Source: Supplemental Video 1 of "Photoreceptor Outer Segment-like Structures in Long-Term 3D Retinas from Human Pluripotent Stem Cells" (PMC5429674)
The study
The authors work on a culture method for differentiating human pluripotent stem cells into three-dimensional retinal tissue. They adjust the medium, oxygen level, starting cell number and plate shape, and follow the cultures by microscopy, gene expression and electrical recording.

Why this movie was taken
It documents the first step of the protocol. Stem cells are dissociated to single cells and seeded in round-bottom wells of a 96-well ultra-low-adhesion plate. The standard protocol uses 3,000 cells per well in 50 µl of mTeSR1 medium with blebbistatin (added to help single cells survive), with the first day at 5% oxygen; whether this well had exactly these conditions is not stated. The line is not given: the study uses IMR90.4 and EP1 iPSCs and H7 ESCs. One well is shown in transmitted light, in a single panel, with no fluorescent marker described. The movie covers about 24 h; a "24 hours" label is printed on the last frame. Frame interval and scale are not given.

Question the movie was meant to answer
How do the dissociated cells behave in the well during the first day after seeding?

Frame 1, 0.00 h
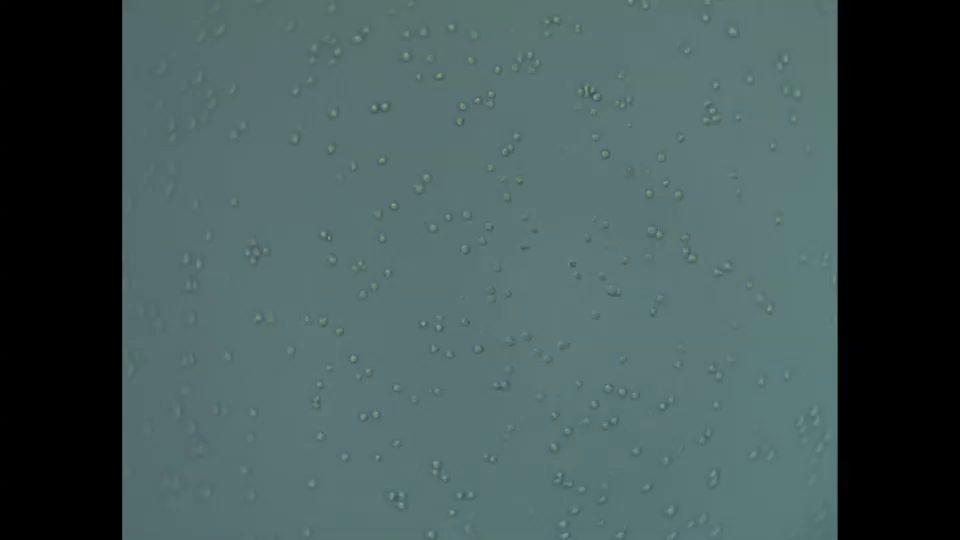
Human pluripotent stem cells normally live as a tightly joined epithelium, held together by E-cadherin junctions linked to a contractile actin cortex. Dissociation breaks those contacts, and in such cells it is known to drive excessive actomyosin contraction, blebbing and death. The protocol's blebbistatin inhibits non-muscle myosin II to prevent this, though its use in this particular well is not confirmed. The ultra-low-adhesion surface denies integrins a foothold, so the cells' main available partners are one another, while gravity and the round bottom should bring them together. The experiment asks whether isolated cells can survive and rebuild contacts to form an aggregate, the starting material for retinal tissue.

At this moment the population is still dispersed. Most cells are single and rounded, with no visible spreading or protrusions, as expected of cells without matrix or neighbours to hold. A few lie in pairs or small groups, which may be incomplete dissociation, early re-adhesion or chance proximity; one frame cannot separate these. The cells toward the sides look blurred and stretched, probably because they rest higher on the curved wall, out of focus, rather than because they are elongated. Transmitted light alone cannot show which cells are viable or whether cadherin junctions have begun to form.

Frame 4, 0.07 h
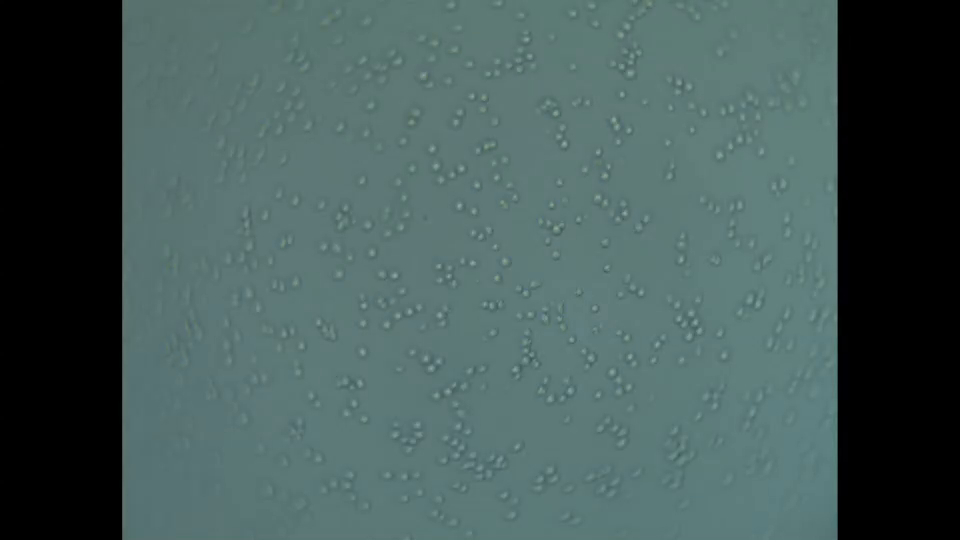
The cells are settling out of suspension and collecting in the bottom of the well, a largely passive step that brings them within reach of one another. About twice as many cells now lie sharply in the focal plane as at the start, and loose chains and small groups have become common. This is a single step between two exposures, probably about ten minutes apart, so individual cells cannot be followed across it, and a disturbance of the medium may contribute. The stillness afterwards is one exposure being held, so it does not show that the cells have come to rest.

Minutes is a plausible timescale for sedimentation through a shallow volume, and too short for division to explain the increase. The cells remain round with distinct outlines, and many group members are separated by gaps, so these are neighbours rather than compacted aggregates. Cadherins could begin binding wherever membranes touch, but the movie does not yet show firm adhesion.

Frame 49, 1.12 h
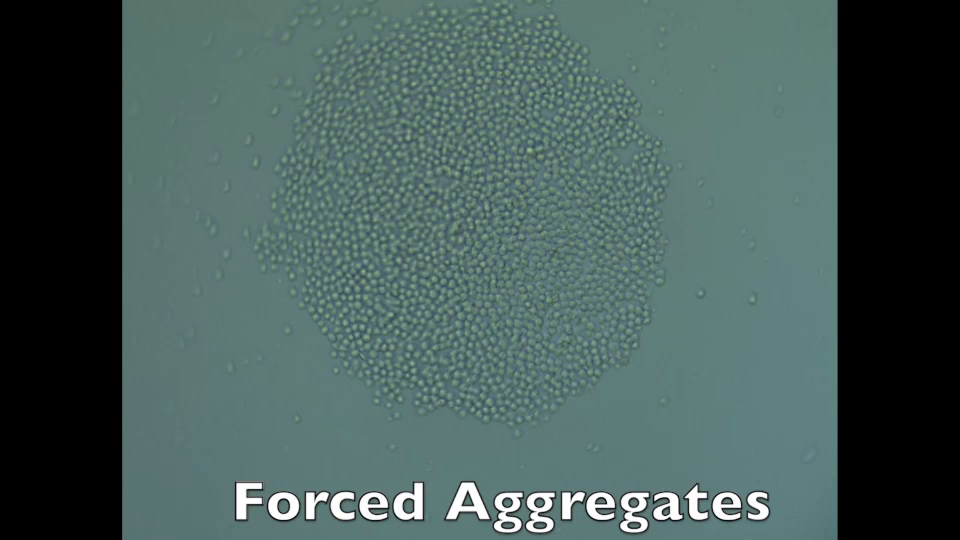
The cells have slid or rolled down the curved, non-adhesive wall and pooled into one crowded disc at the bottom of the well. Gravity probably does most of this work, since the cells stay round and show no visible protrusions that would suggest crawling. Most of the gathering happens in the first half hour or so; stragglers then join the margin and filling slows, with roughly 1,850 separate cells countable in view by the end.

Each cell outline is still distinct, so this looks like a shallow layer of packed neighbours, not yet a compacted tissue. One loose group travelled inward and merged with the disc's flank, which could reflect early adhesion or simply a shared path downhill. By the end, spacing is less even, with small gaps and a notched edge. Cells may be starting to pull on neighbours through new cadherin contacts, but settling and crowding could also cause this.

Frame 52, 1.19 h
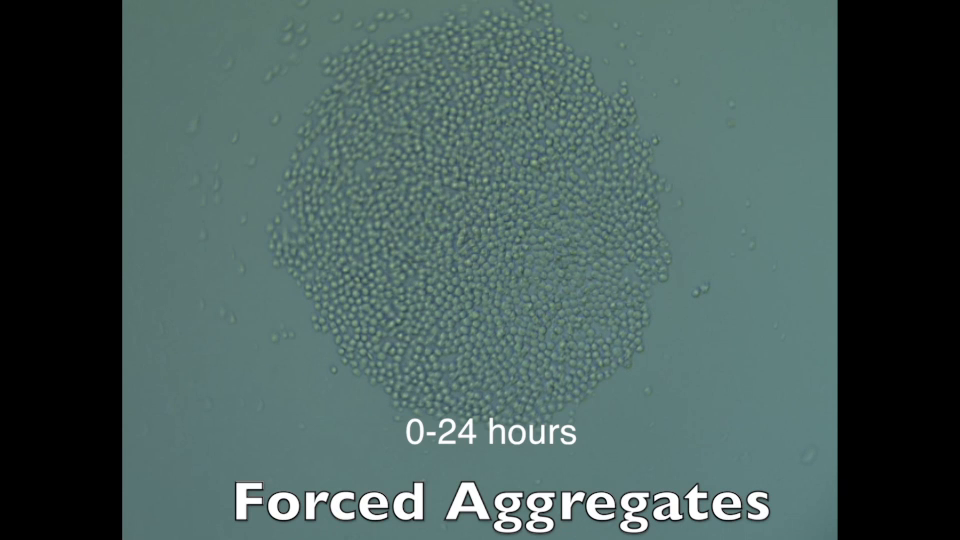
The cell layer is drawing in its loose edges while its members keep changing position, so it still behaves as a mobile crowd rather than a bonded tissue. Within a single step of about ten minutes, the group projecting from one flank has been taken into the main body and outlying cells have joined the margin. An earlier notch closed while another opened on the same side, and small gaps persist inside, suggesting local rearrangement without uniform compaction.

Outside the disc, two cells that were apart now lie side by side, one having moved much farther than the other. Their meeting falls between exposures, so nothing yet shows whether they hold on to each other: a first cadherin contact would fit, but so would a downhill collision. Cells remain round and individually outlined, without visible flattening against neighbours. If blebbistatin is present, it would probably weaken the myosin-driven tension that helps compact an aggregate, even as adhesion begins.

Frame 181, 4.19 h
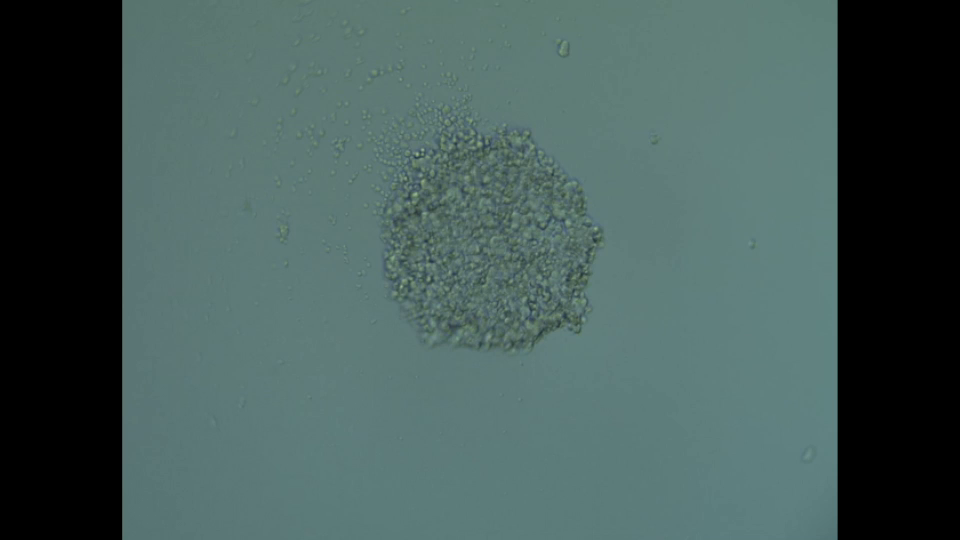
The cells are now pulling themselves together into a cohesive, three-dimensional aggregate. The disc shrinks to roughly half its diameter, and so to less than a third of its area, steadily for about two hours and then more slowly in the last hour, whereas gravity-driven filling had already slowed before this began. Closing gaps alone is unlikely to account for so much lost area, so cells are probably also stacking into layers. First the even spacing breaks into small clusters, then outlines blur together and one margin thickens and seems to fold inward, as a bonded sheet would.

The likely driver is cadherin adhesion, with each new contact replacing free surface and cortical tension drawing neighbours closer. If blebbistatin is present, inhibition may be incomplete or adhesion may do most of the work; the movie cannot tell which.

Along one flank, many bodies, mostly smaller than the cells, stay outside while the mass retracts. They are probably dying cells or fragments that cannot adhere, though no viability marker confirms this.

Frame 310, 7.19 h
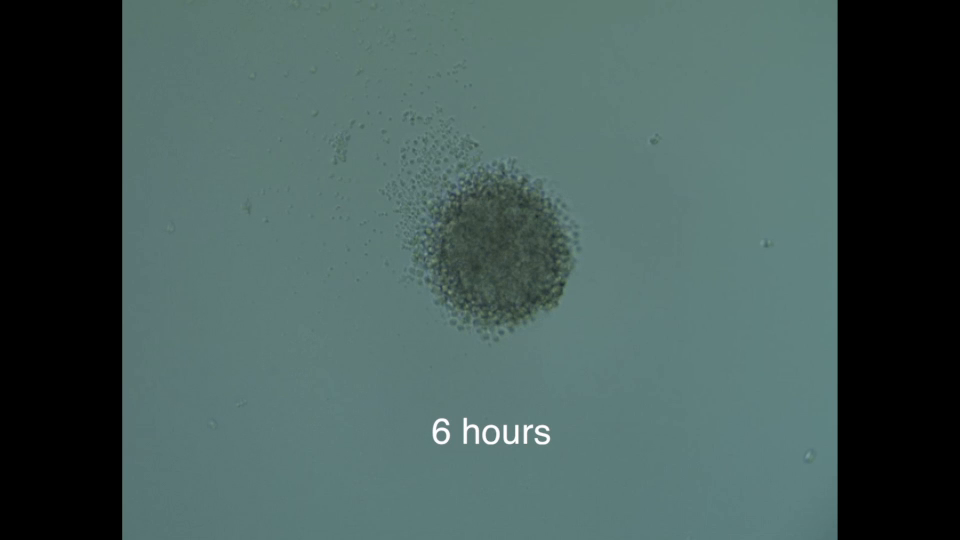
The aggregate is compacting from a ragged, layered sheet into a rounded, thicker mass. Its area, loose fringe included, falls by about two-fifths, with shrinkage slowing toward the end, while the centre darkens strongly and single-cell outlines there disappear. More cells are probably stacked in the light path and pressed closely together, which supports the earlier idea of layering. Corners and the flank notch smooth away, as expected when adhesion and cortical tension act like surface tension and minimise exposed surface. That makes cohesion across the whole mass more convincing than passive pooling, although the curved well also favours a round outline.

A loose fringe of round cells now surrounds the dense core, even along margins that were clean before. Because it appears as the edge retracts, these cells were probably left behind or shed. They may be dying or weakly adhesive, or viable cells not yet incorporated; transmitted light cannot distinguish these. The small bodies on the original flank still remain largely outside, consistent with poor adhesion.

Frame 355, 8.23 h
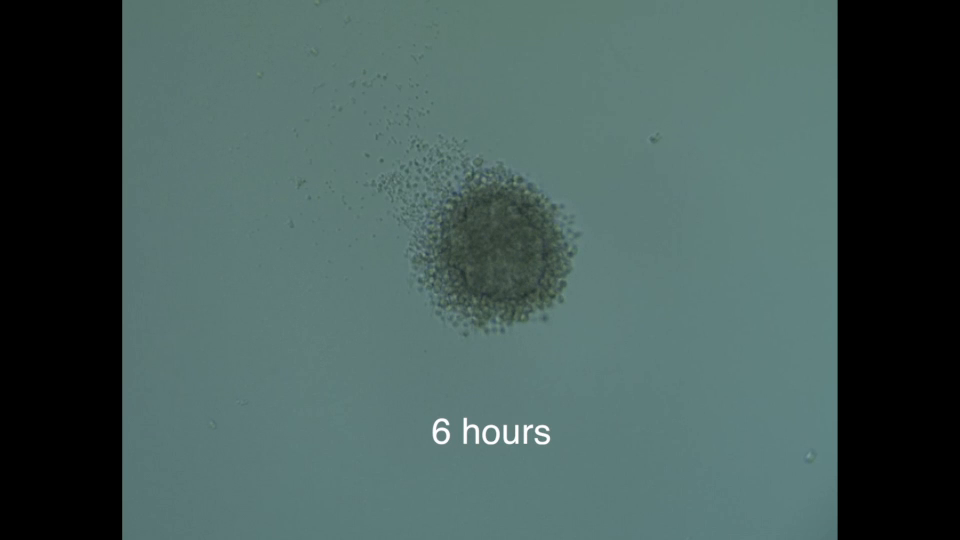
The aggregate is separating into a cohesive core and a loose coat of round cells. A dark, fairly smooth boundary appears in patches, then surrounds most of the core as it draws inward, while the outer margin of the whole mass barely moves. The coat therefore widens mainly because the core retracts from it, supporting the earlier idea that these cells are left behind. The boundary probably marks an optical step where tightly joined tissue meets loosely packed cells. Stronger cadherin adhesion and cortical tension in the core could exclude poorly adhesive or dying cells, but an uneven starting thickness or a focus change could also sharpen this edge.

Outside, one body travels in quickly and lodges at the margin, and the cloud of small bodies on the original flank shifts closer. Gravity on the curved wall could explain both, so arrival does not demonstrate incorporation. Whether the coat cells are viable remains unresolved.

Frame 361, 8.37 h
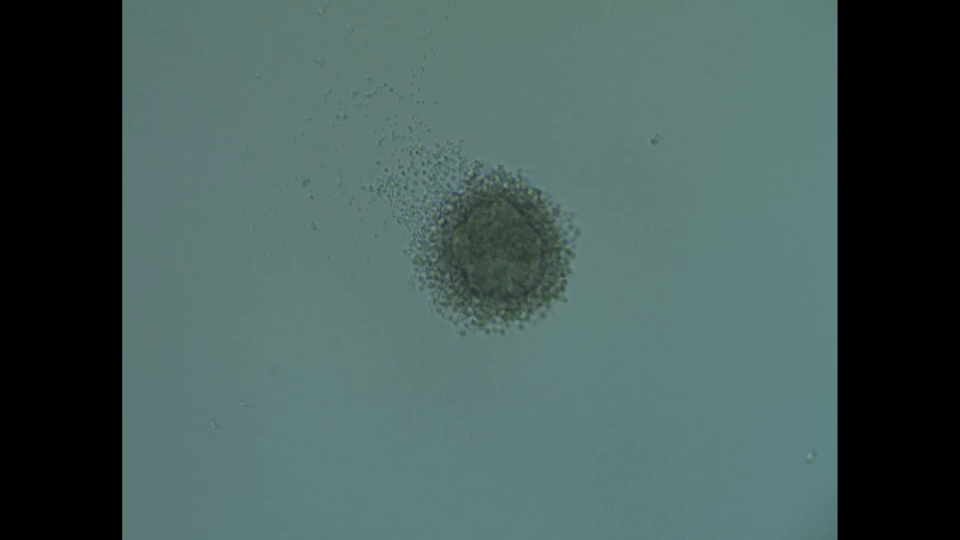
The aggregate's core keeps tightening, and its boundary with the loose coat becomes clearer and more nearly complete. In one step of about ten minutes the core's area falls by a few per cent, its lower flank indentation becomes shallower, and the coat's outer edge barely moves, so the extra coat width comes mostly from core retraction rather than newly arriving cells. Such tightening fits cadherin-bonded cells under cortical tension reducing their exposed surface, although the core keeps a slight peak and is no rounder overall. The ring could be an outer cell layer sealing to its neighbours, but transmitted light cannot distinguish that from the optical edge of a thicker mass.

Coat cells stay round and individually outlined, showing no clear incorporation. Several small bodies on the original flank drift a little toward the aggregate, probably downhill, without visibly joining the core.

The printed 6 hours had first appeared about two hours earlier, when the aggregate was still contracting, and stayed on view; it marks that moment, so the present state belongs to about 8 h.

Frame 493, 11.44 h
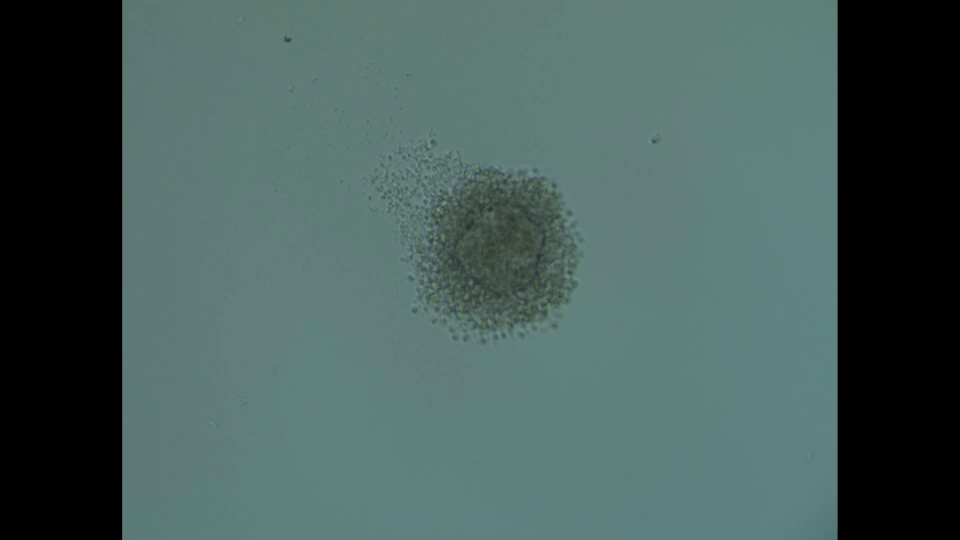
The core is still compacting, but ever more slowly. It loses about a tenth of its width and a fifth of its area over about three hours, nearly all in the first two, while the coat of round cells grows thicker and denser-looking. Unlike before, the coat's outer edge also moves outward, by about one cell diameter on average, so core retraction alone no longer explains the widening. The core may be shedding poorly adhesive or dying cells, or coat cells may be loosening and spreading over one another. Division is possible, but no dividing cells can be identified.

The core's outline shifts between rounded and angular. Its boundary becomes nearly complete early in the interval and then breaks up again, so the ring noted earlier was not a steadily smoothing, sealed edge. Cells at this boundary are probably still rearranging under uneven adhesion and tension, although overlying coat cells could also alter its appearance.

The small bodies on the original flank thin out farther away and gather closer to the aggregate, probably by sliding downhill. Most remain separate from the core, so proximity still does not amount to incorporation.

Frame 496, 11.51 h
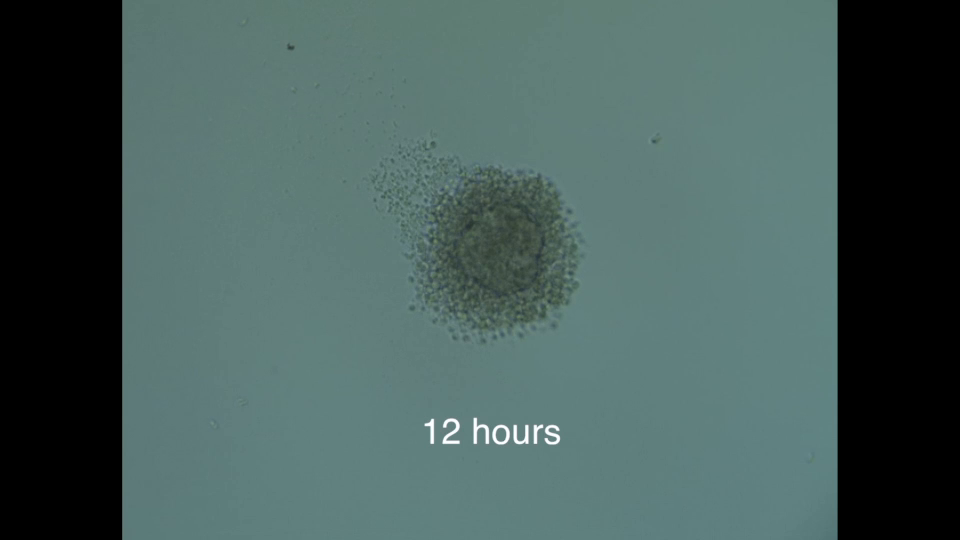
The core appears to tighten slightly, mainly because its boundary draws inward on the side facing the small bodies while the opposite boundary stays nearly in place. Cells there are probably giving up exposed surface as cadherin contacts and cortical tension pull them together. This is a single small step, changing the area by only a per cent or two, and the boundary has wavered before, so it may not last. The picture is held still before this step, so the apparent pause does not mean that compaction stopped.

The coat's outer edge barely moves, and its cells remain round and individually outlined. Any slight widening therefore comes from core retraction, with no visible incorporation. A few distant bodies drift toward the aggregate, as expected for settling on a curved, non-adhesive wall.

The 12-hour milestone appears here, close to the time counted from the exposures. Half a day after seeding, the contraction that dominated the first hours has largely run down.

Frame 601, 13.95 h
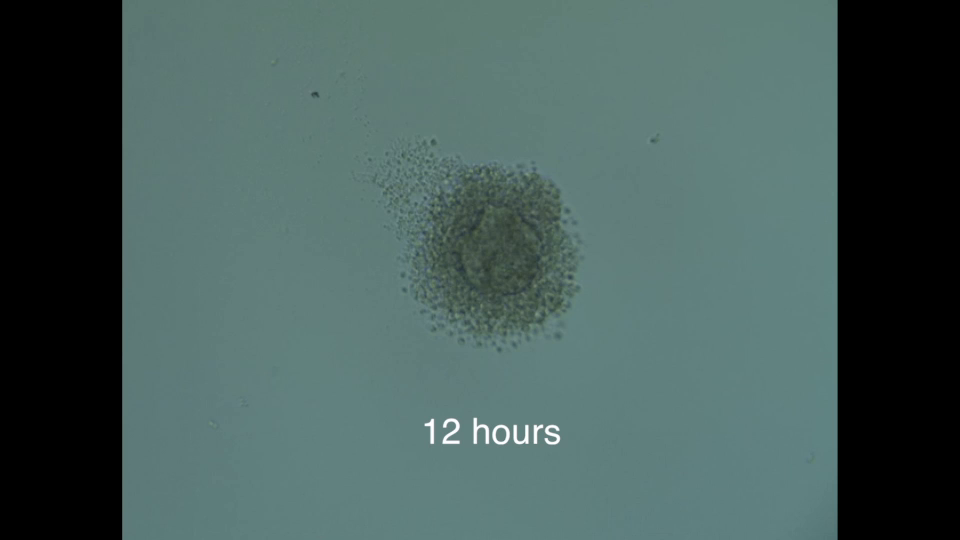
The core has nearly stopped shrinking, and its cells are now mainly reshaping its surface. Its width and height end close to where they began, and its area falls only a few per cent over about two and a half hours. A blunt peak develops on the margin next to the flank cloud and persists, so the outline ends more angular than it began. Cadherin-bonded cells are probably packed about as tightly as their adhesion and tension allow for now, with uneven tension or local rearrangement holding the outline angular. The boundary becomes sharper and more continuous midway, then breaks up again by the end. That transience argues against a stable seal between surface cells, although shifts in the overlying coat could also reveal and hide it.

The coat spreads slightly outward and its rim loosens into separate round cells. With the core steady, retraction cannot explain this; weak adhesion, shedding or dying cells could. Distant bodies keep sliding downhill and collect at the outer edge of the flank cloud, without visible incorporation into the core.

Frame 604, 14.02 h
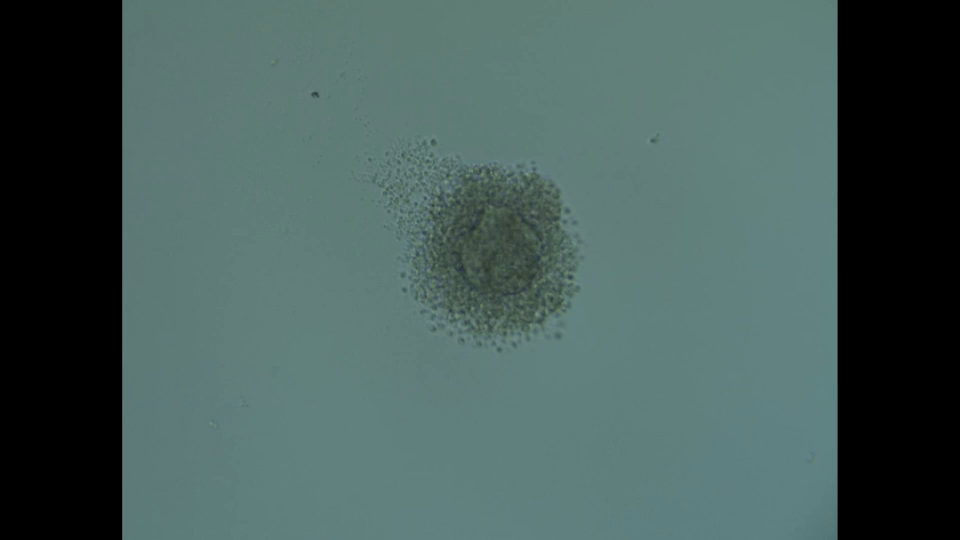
The aggregate shows no visible change in this step: the core keeps its size and blunt peak, its boundary is broken in the same places, and even individual round cells at the coat's rim and bodies in the flank cloud hold their positions. Only the 12-hour label disappears, which supports reading it as a milestone marker rather than a running clock.

So exact a match among loosely held cells suggests the same picture is being held or that very little time passed. It therefore cannot show that compaction has finished or that cadherin adhesion and cortical tension have reached balance. The persistence of the peak here adds no evidence that the shape is stable, and whether the coat cells are viable, dying or still able to join the core remains open.

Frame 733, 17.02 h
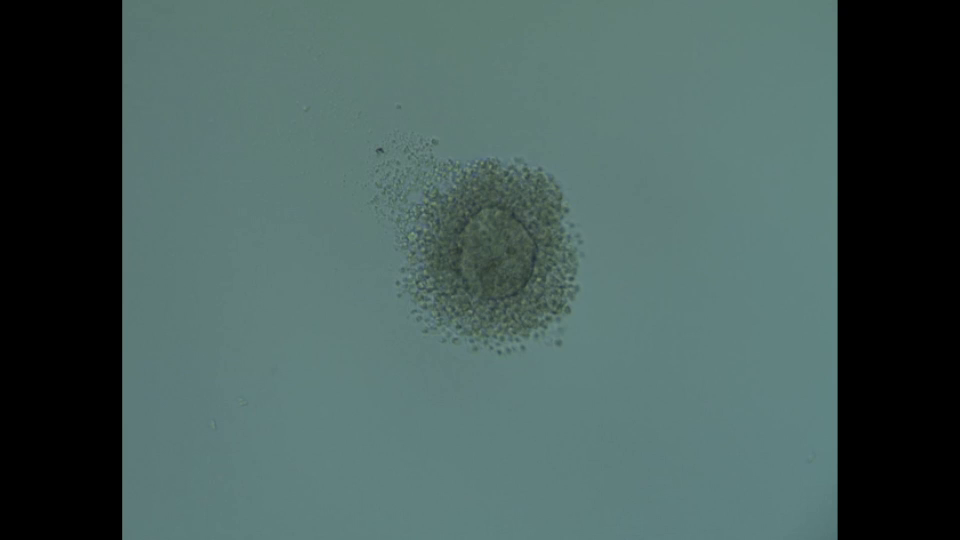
The core reshapes without getting smaller. It draws in from its sides while its length stays the same or grows slightly, so the angular, peaked mass becomes a smoother, slightly elongated oval of nearly unchanged area. The outline passes through several uneven shapes first, and most of the smoothing comes late. This fits cadherin-bonded cells exchanging neighbours under cortical tension until corners that expose extra surface are lost. The blunt peak was therefore temporary, while the arrest of shrinkage holds over these three hours.

The coat's outer edge keeps creeping outward, by up to about one cell diameter on the side below the small bodies and less elsewhere, so the coat widens by its own spreading as well as beside the narrowing core. Its cells look more distinctly round and separate, with no visible incorporation, consistent with weak adhesion or death, though a focus change could also sharpen them.

One distant body travels abruptly to the coat's margin and is soon indistinguishable there. Another slides steadily toward the flank cloud, then slows on reaching it, probably because the wall flattens or the cloud obstructs it.

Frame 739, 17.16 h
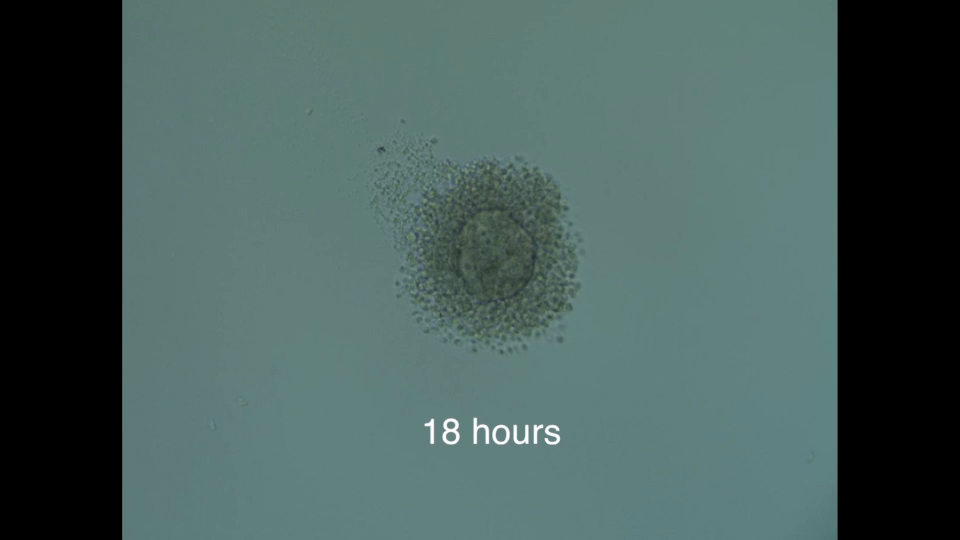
The core barely changes in this single step. Its upper edge draws down very slightly, and the boundary on the side below the small bodies becomes more complete and easier to see, while its area and its slightly elongated oval form stay the same within what can be measured. A cohesive mass making small local adjustments under adhesion and cortical tension would look like this, but shifting coat cells or focus could also make that faint edge clearer.

The coat's outer margin stays in place and its cells remain round and separate, with no visible incorporation. One outlying body slides toward the flank cloud and another shifts slightly the same way, as expected for loose material on a curved wall.

The picture then appears held while the 18-hour milestone is shown, so this stillness is no evidence that compaction has ended. Reshaping from the 12-hour milestone therefore spanned about six hours, a slow process compared with the early gathering.

